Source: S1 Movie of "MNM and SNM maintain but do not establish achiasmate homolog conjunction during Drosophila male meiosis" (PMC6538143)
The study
Drosophila melanogaster males pair homologous chromosomes for meiosis I without synaptonemal complex or cross-overs, and this requires the proteins MNM and SNM. The authors change when during spermatocyte maturation these proteins are present and examine the chromosomes.

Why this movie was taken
It follows a living spermatocyte of the mnm(l) genotype, an mnm null mutant in which MNM-EGFP is supplied only late, from a betaTub85D-driven transgene. Magenta is His2Av-mRFP (histone, chromosomes). Green is MNM-EGFP plus the centromere marker Cid-EGFP. At these display settings only the strong MNM-EGFP dot associated with the sex chromosomes (X and Y) is clearly visible; centromere signals are too weak to see. The small chromosome 4 is not readily seen with this histone marker. Single panel, dissected testis cysts in culture at 25°C, spinning disc confocal, maximum intensity projections of 24-30 planes 0.5 µm apart. The printed clock (h:mm:ss) runs from 0:00:00 to 0:55:25, averaging about 25 s per frame. Scale bar 3 µm.

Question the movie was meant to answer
How do the chromosomes and the green dot behave as this cell goes through meiosis I?

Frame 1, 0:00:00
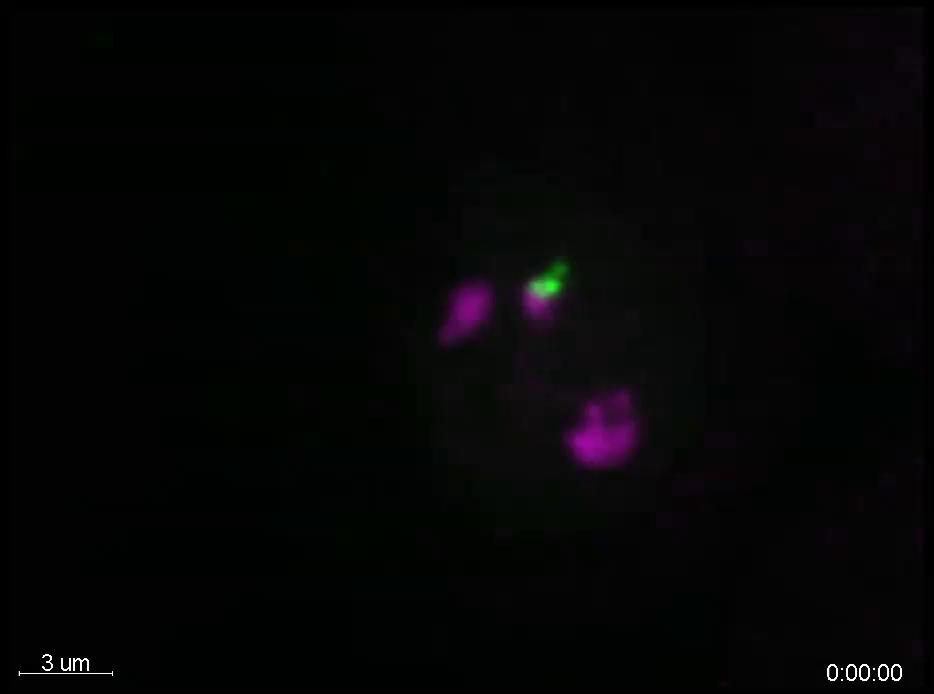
The system is a *Drosophila* primary spermatocyte entering meiosis I, where each chromosome must stay joined to its homolog until the spindle pulls the two to opposite poles. Males do this without cross-overs. From other work, MNM and SNM hold homologs together instead, and they concentrate on the X-Y pair at its ribosomal DNA repeats. The linkage must resist spindle tension through metaphase, then be released at anaphase I. Without MNM, homologs typically come apart into univalents that segregate at random. This cell had no MNM during early maturation and received MNM-EGFP only late, so the movie tests whether late protein can still provide working linkage.

At the start, the His2Av-marked chromatin is already compacted into three well-separated masses a few micrometres apart, not gathered on a metaphase plate. This fits late prophase or early prometaphase I. MNM-EGFP sits at one side of the smallest visible mass, as a bright body with a dimmer extension, which marks that chromatin as sex chromosomal; late-made MNM can therefore still reach its usual site. The other two masses are probably the large autosomes, 2 and 3. Three masses would fit three bivalents, but proximity does not prove linkage: unlinked homologs could share a territory, and the lower mass is lobed. Tension from the spindle will be the real test.

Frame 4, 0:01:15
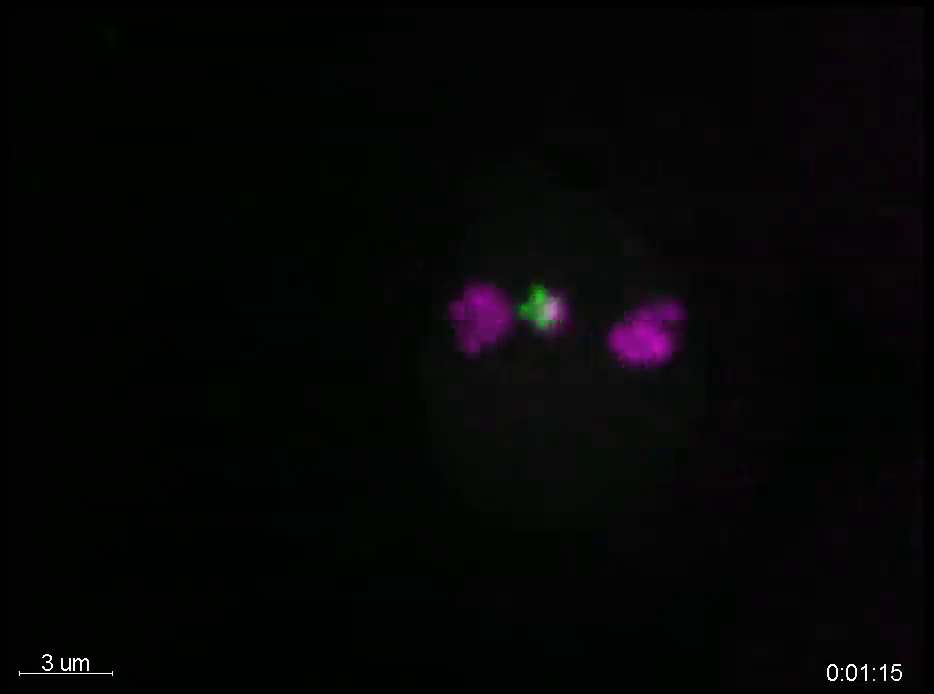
The chromosomes are now moving actively, which suggests the cell is in prometaphase I, with spindle microtubules capturing and pulling on kinetochores. The lobed autosomal mass travels about 3 µm in 75 s in roughly even steps, while the other two shift far less. The cell as a whole is therefore not simply drifting or turning; this mass is being carried on its own, probably by kinetochore attachment or motor transport. Its lobes swing round but stay together. The other autosomal mass broadens, either by turning to show a wider face or by loosening slightly.

The sex chromosomes rotate, bringing their MNM-EGFP to the side facing the nearby autosome. MNM moves with the chromatin, so it is attached to it rather than floating beside it.

All three masses remain whole, but shared movement does not yet prove linkage, since homologs drawn toward one pole would also travel together. Their near-alignment in projection is not a metaphase plate: they remain micrometres apart.

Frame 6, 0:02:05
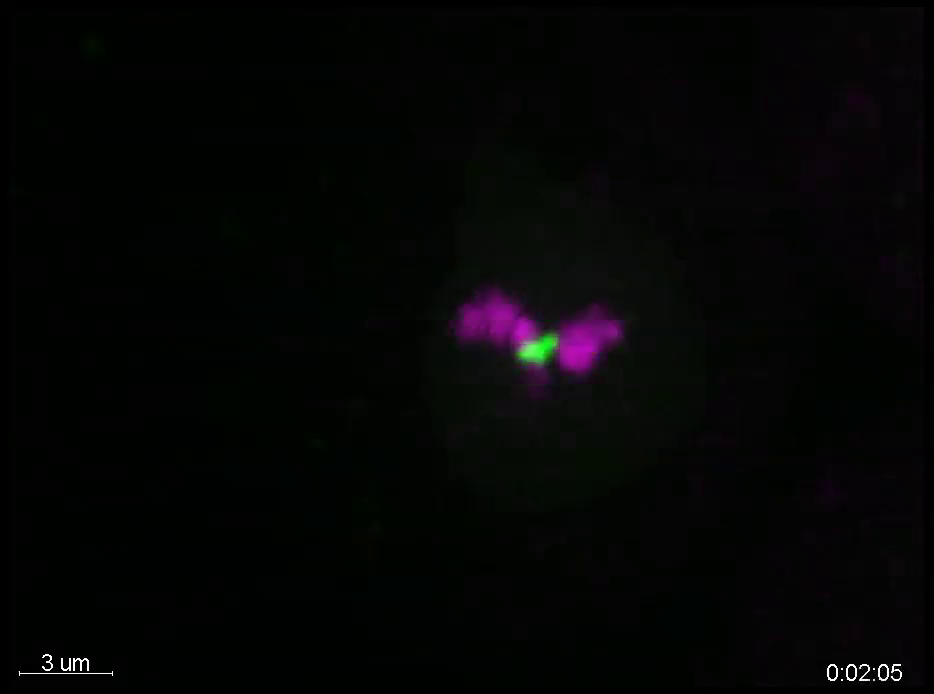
The chromosomes are gathering toward what may become a metaphase plate. The lobed autosomal mass barely moves for 25 s, then jumps about 2 µm toward the sex chromosomes in the next 25 s (4-5 µm/min) and stays whole. The other autosomal mass holds its place, so one chromosome mass is being moved, not the whole cell. The pause and sudden run suggest a new or corrected kinetochore attachment, though no microtubules are labelled; in control spermatocytes such jumps of single kinetochores break up the early chromosome arrangement (PMC5957430).

The sex chromosomes turn first. Their MNM-EGFP, which faced the neighbouring autosome, swings to the flank turned toward the nuclear centre and now lies between the main sex chromatin and a much fainter piece about 1.2 µm away on its far side. This fits X and Y joined at MNM-marked rDNA, making late MNM a possible working link. In other spermatocytes the Y carries very little His2Av-mRFP and the X carries it mainly in its long arm (PMC5957430), so the faint piece is probably Y or centromere-side X chromatin; chromosome 4 is less likely, because this histone marker hardly shows it. Stretch along that axis would favour bi-orientation; neither autosomal mass shows a clear split.

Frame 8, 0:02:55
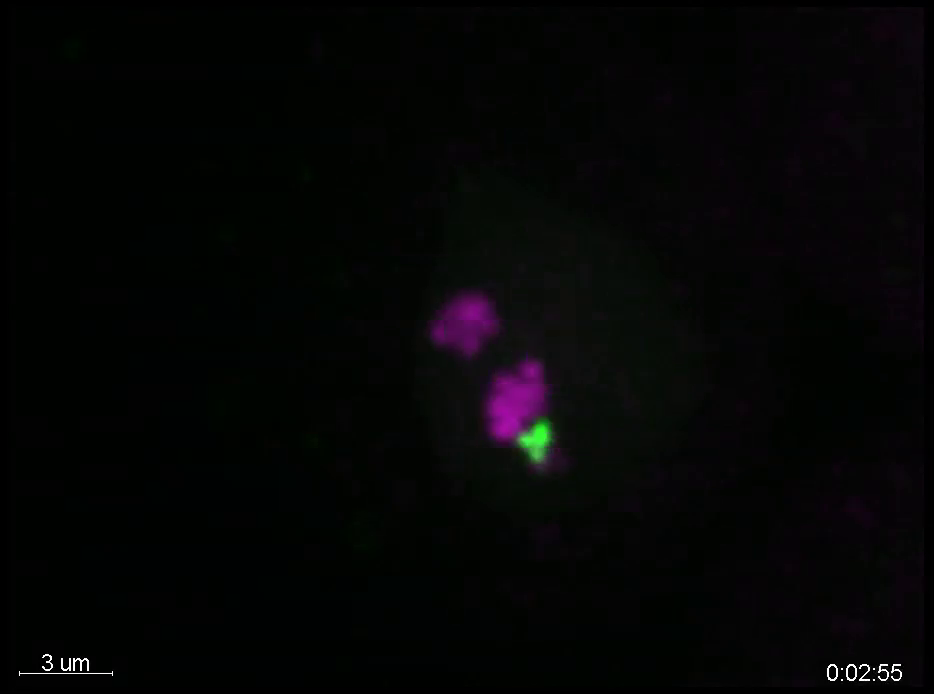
The chromosomes are still in prometaphase reshuffling, and what looked like early gathering toward a metaphase plate has not held. The lobed autosomal mass shifts about 1 µm toward the sex chromosomes, then runs roughly 2 µm in 25 s, about 5 µm/min. The sex chromosomes travel beside it, while the other autosomal mass largely keeps its place and becomes more compact. Pulling along shared microtubules, or a local turn of the spindle, could explain this joint swing; with microtubules unlabelled, I cannot separate these.

The sex chromosomes have left the gap between the autosomes and now lie at the far end of the group. Their main chromatin is no longer distinct, probably because it overlaps the autosome in projection. The faint chromatin piece stays within about 1 µm of MNM-EGFP throughout and moves with it, as expected if it is part of the sex chromosomes, probably the histone-poor Y. Closeness alone would not exclude chromosome 4, which usually stays near the sex chromosomes in other spermatocytes (PMC7529252), although this marker barely reveals it. The gap to MNM does not widen, so there is no sign yet of X-Y stretching under tension. MNM becomes more lobed, through turning or deformation.

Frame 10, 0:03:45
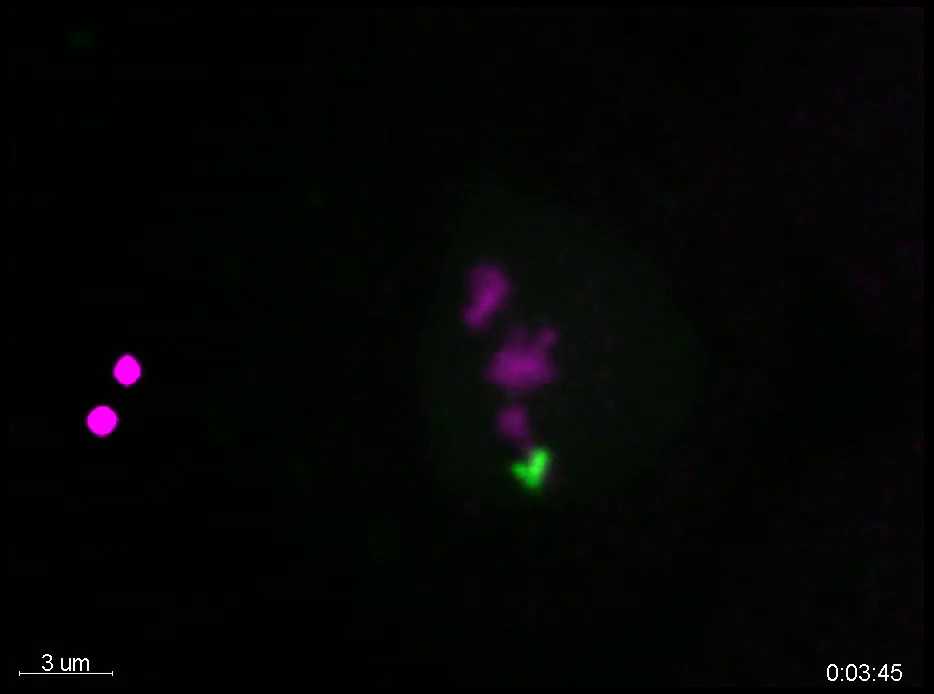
The sex chromosomes change their arrangement more than their length, so X-Y stretch is not yet shown. The sex chromosomal chromatin reappears clear of the lobed autosome, so its earlier loss was overlap in projection. At first it touches MNM-EGFP, with the faint chromatin piece on the opposite side. In the next 25 s the main chromatin shifts about 0.7 µm toward the autosomes while MNM barely moves, and their separation roughly doubles to 1.6 µm. The faint piece does not vanish: it now lies under MNM, joined to the main chromatin by a thin His2Av thread. The distance between the two chromatin parts grows only from about 1.3 to 1.5 µm. Rotation of the bivalent, or MNM shifting from one part toward the other, explains most of the change; a weak kinetochore pull on the main chromatin could add to it.

Both autosomal masses move about 1 µm away from MNM, mostly in the first 25 s. One narrows into a rod and the other extends arms, which suggests reorientation under uneven spindle forces; neither splits. The general His2Av dimming is probably imaging-related. The two intense bodies appearing outside the cell are not its chromosomes.

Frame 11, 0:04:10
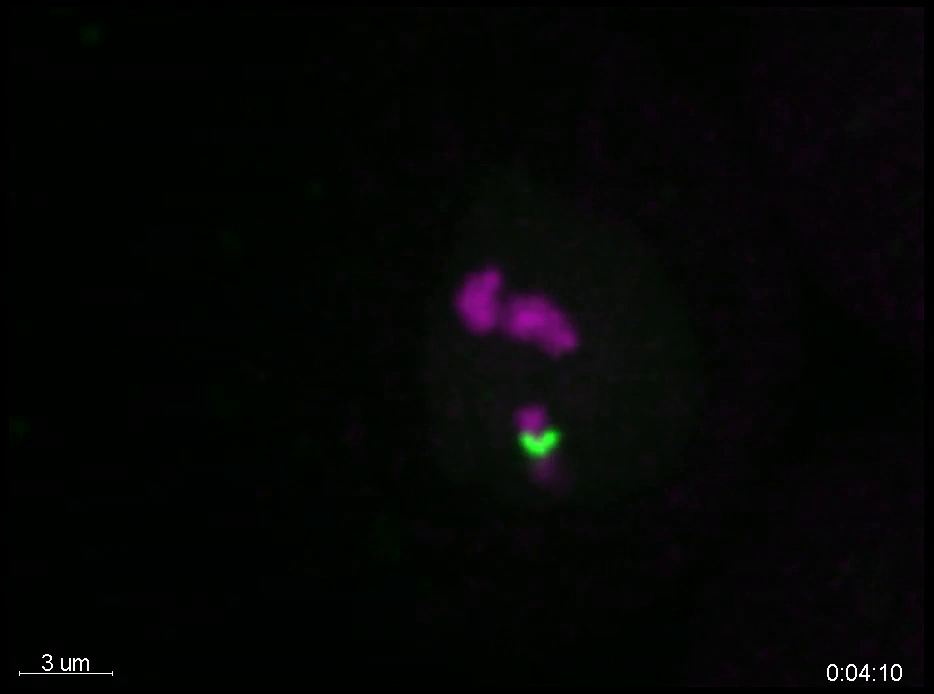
The sex chromosomes return to the chromatin-MNM-chromatin order and still look like a linked pair. The distance from the main sex chromatin to MNM-EGFP halves from 1.6 to about 0.7 µm, as MNM moves back and the chromatin shifts slightly toward it. MNM now forms a compact crescent cupping that chromatin, and the faint piece reappears on its far side, 0.7 µm beyond. The two chromatin parts stay about 1.4-1.5 µm apart, so this is mainly a change in how MNM sits along the pair, through turning or local sliding, and not recoil of a stretched X-Y link. The recurring order with nearly constant spacing nevertheless strengthens the case for one bivalent with MNM at or near its join.

The lobed autosomal mass runs about 1.4 µm away from the sex chromosomes (3-4 µm/min) and ends beside the other autosome, which mainly reorients. The autosomes therefore move independently of the sex chromosomes. Both stay whole, but no metaphase plate has formed: prometaphase continues.

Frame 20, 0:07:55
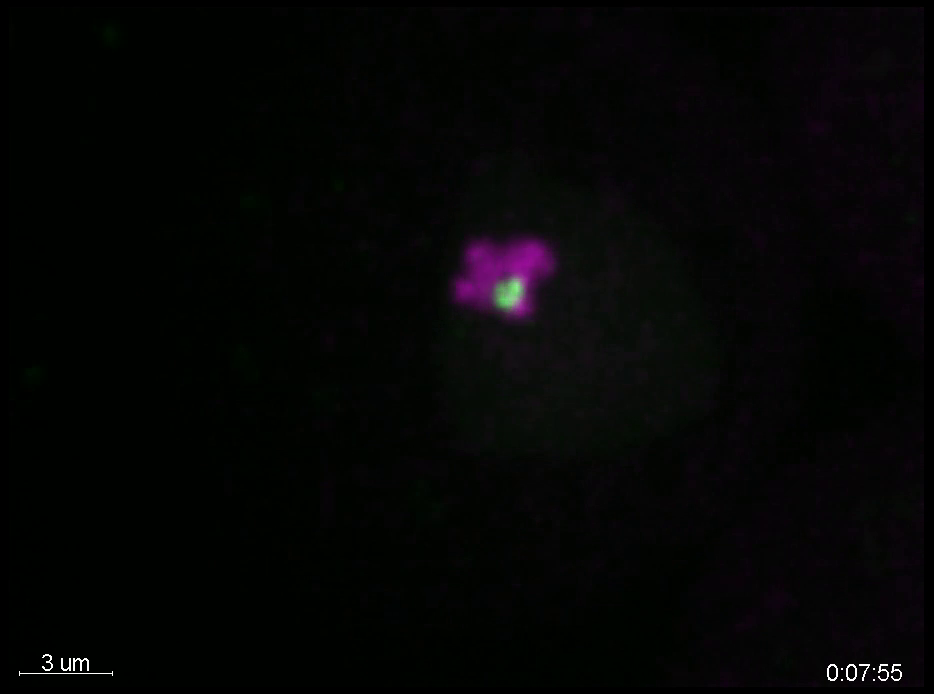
The sex chromosomes have rejoined the autosomes, so all chromosomes now form one cluster. For about 100 s they stay apart, keeping the chromatin-MNM-EGFP-chromatin order with little stretch, which strengthens the case that the faint piece is physically attached. They then travel about 3.3 µm in 50 s (near 4 µm/min) toward the autosomes and about 2.5 µm in the next 50 s, their main chromatin leading and MNM trailing. A kinetochore pulled along the spindle would explain this. The autosomes mostly reorient, and each shows lobes that could be chromosome arms or homologs.

The cluster, about 3 µm wide, may be an early metaphase plate. It lies near one edge of the faint nuclear or spindle territory, however, so gathering near one pole is also possible.

MNM changes from a crescent to a rounder, dimmer body, beginning before it overlaps the autosomes. Rotation, depth or bleaching could cause this; early MNM loss is unproven. With the chromosomes overlapping, X-Y linkage cannot be judged now.

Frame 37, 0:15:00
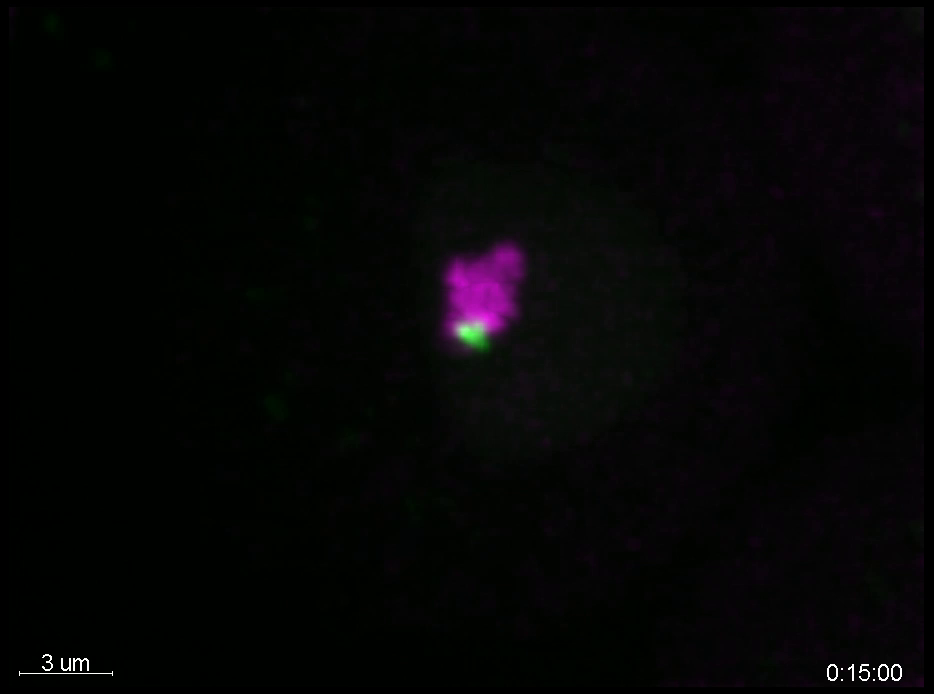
The chromosomes stay congressed, and the cell appears to have settled from rapid prometaphase movement into a metaphase-like hold. For seven minutes all the His2Av chromatin remains in one cluster of nearly constant size, about 6 µm² in projection and 2.5-2.6 µm across its narrow side. Its long axis, about 3.5 µm, swings round by some 40°, through turning of the plate or exchange of lobes. The micrometre-scale runs of single chromosomes have stopped, leaving local reshuffling of lobes. Balanced kinetochore pulling could explain this, but the cluster still lies near one edge of the faint nuclear or spindle territory, so a one-sided gathering is not excluded.

The sex chromosomes keep adjusting. MNM-EGFP first protrudes about 1 µm from the cluster, then is drawn back against chromatin, shifts along it and ends at one end. It stays a single, angular body, perhaps deformed by changing tension, so no X-Y separation is evident. Its renewed brightness shows that the earlier dimming was not MNM loss. With no anaphase yet, persistent MNM fits linkage not yet released, but the overlapping autosomes hide whether their homologs are joined.

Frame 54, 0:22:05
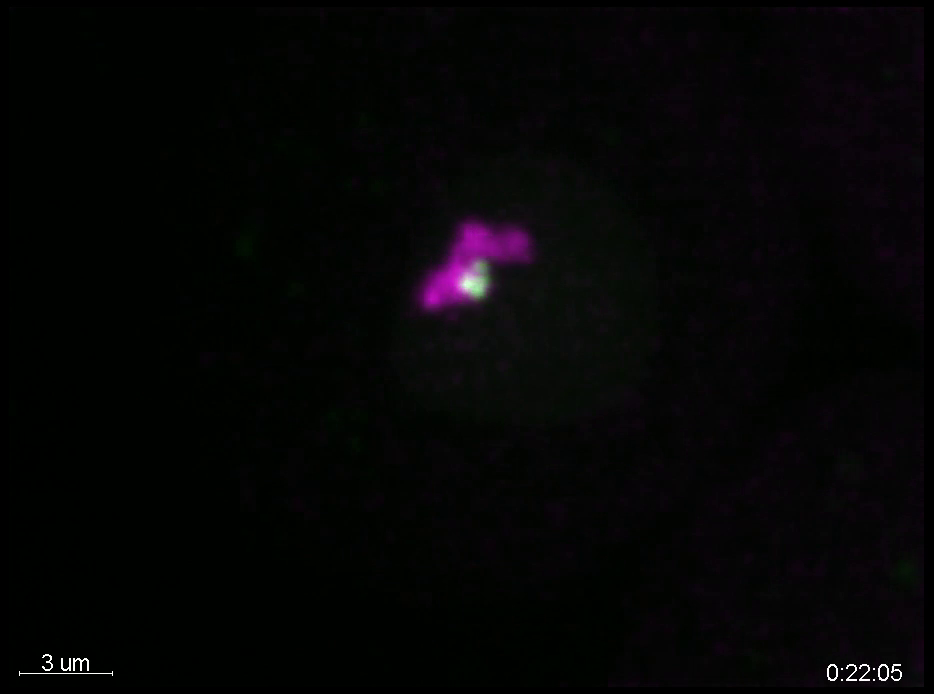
The chromosomes remain in a pre-anaphase hold, but the cluster is slowly rearranging rather than staying a fixed plate. From about 17 minutes, chromatin lobes spread along opposite ends, and the block becomes a bent band about 4 µm long and little over 1 µm wide in places. All His2Av chromatin stays connected in projection, so no homologs have visibly gone to opposite poles. Kinetochore pulls shifting individual chromosomes could produce this, as could a broad plate turning edge-on.

The sex chromosomes move with this change: MNM-EGFP shifts from the end of the cluster to its concave flank as a neighbouring lobe extends past it. It briefly looks forked, then becomes one bright body with a dimmer extension, overlapping chromatin. Its persistence fits X-Y linkage not yet released, without proving tension.

The faint MNM-EGFP haze, now 8-9 µm across, marks the nuclear or spindle territory inside a larger cell. The chromosomes still lie off its centre, so stable bi-orientation remains uncertain.

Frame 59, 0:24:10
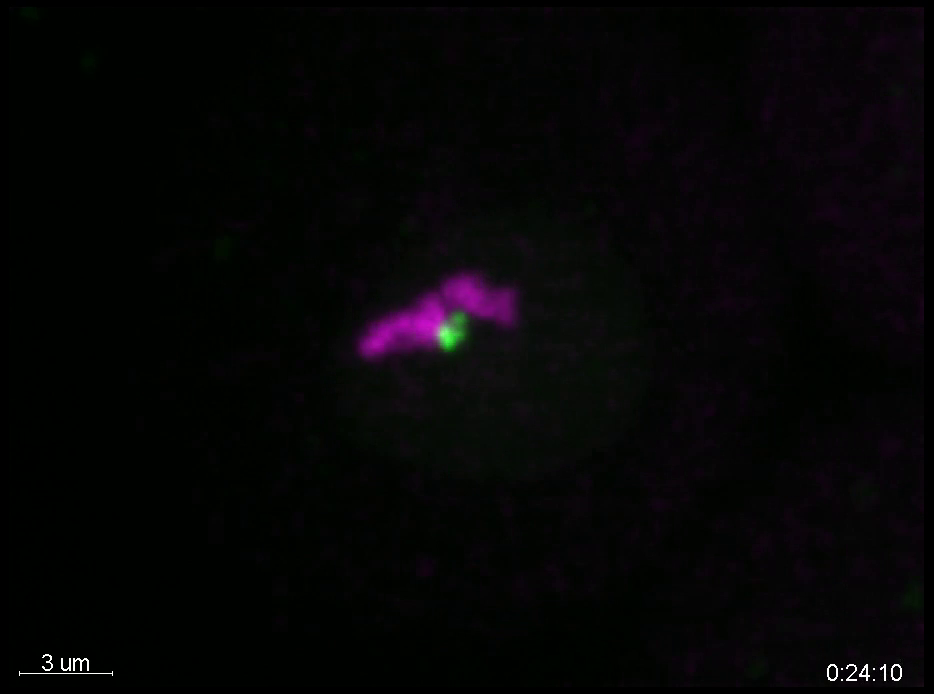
The chromosomes are spreading along one axis, probably the slow stretching of bivalents with which anaphase I begins. The His2Av band first shortens slightly, then from about 22:55 lengthens steadily to just over 5 µm, roughly 1 µm/min, slower than the earlier single-chromosome runs. Most of the gain is in one arm, which draws out from about 2 to 3 µm, while the other keeps its length; a narrow cleft now marks their junction. In control spermatocytes, poleward movement starts slowly and stretches the bivalents for 1-2 minutes, presumably against residual linkage, before the autosomes part and separate fast (PMC7529252). A bent plate rotating or unfolding would look similar, and no homologs have clearly parted.

The sex chromosomes' MNM-EGFP remains one bright body beside this cleft, with its dimmer extension pointing toward it. It moves nearly 2 µm, but the faint surrounding territory shifts similarly, so this is mostly shared movement. Its varying overlap with chromatin probably reflects rotation. The bright MNM fits an X-Y linkage not yet released, but does not exclude early anaphase: in controls the dot begins to fade only once the autosomes have separated. X and Y cannot be distinguished here.

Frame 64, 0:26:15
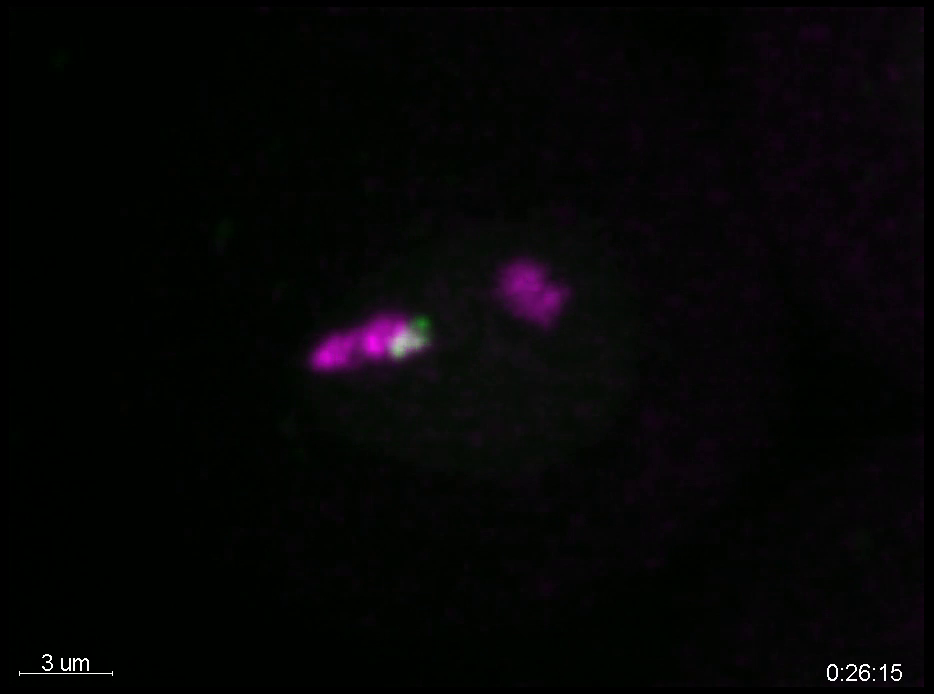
The cell is entering anaphase I: the chromosomes have split into two groups moving apart, while the sex chromosomes still appear joined. The cleft in the His2Av band opens into a clear gap by about 25:00 and widens steadily to about 2 µm. The centres of the groups separate from about 3.4 to 5.4 µm in the last 75 s, about 1.6 µm/min, faster than the preceding stretch. Both move in opposite directions, which suggests opposing spindle pulls, so the cleft was a real chromosome boundary and the lengthening was not just a bent plate unfolding.

The two groups differ because one carries the sex chromosomes. One is a lobed mass about 2 µm wide, probably autosomal; the other is longer and has all the visible MNM-EGFP at its inner end, with no visible bridge to the departing mass. This fits autosomal homologs parting while the X-Y pair stays together on one side, although random partition of univalents is not excluded. MNM stays a single body but begins to spread along the chromatin: its peak falls by about a quarter or more while its total signal hardly changes. In controls, too, autosomes separate first, with the sex chromosomes slightly behind and MNM fading as autosomes speed up (PMC7529252). Bright MNM is therefore expected now and does not argue against a normal anaphase.

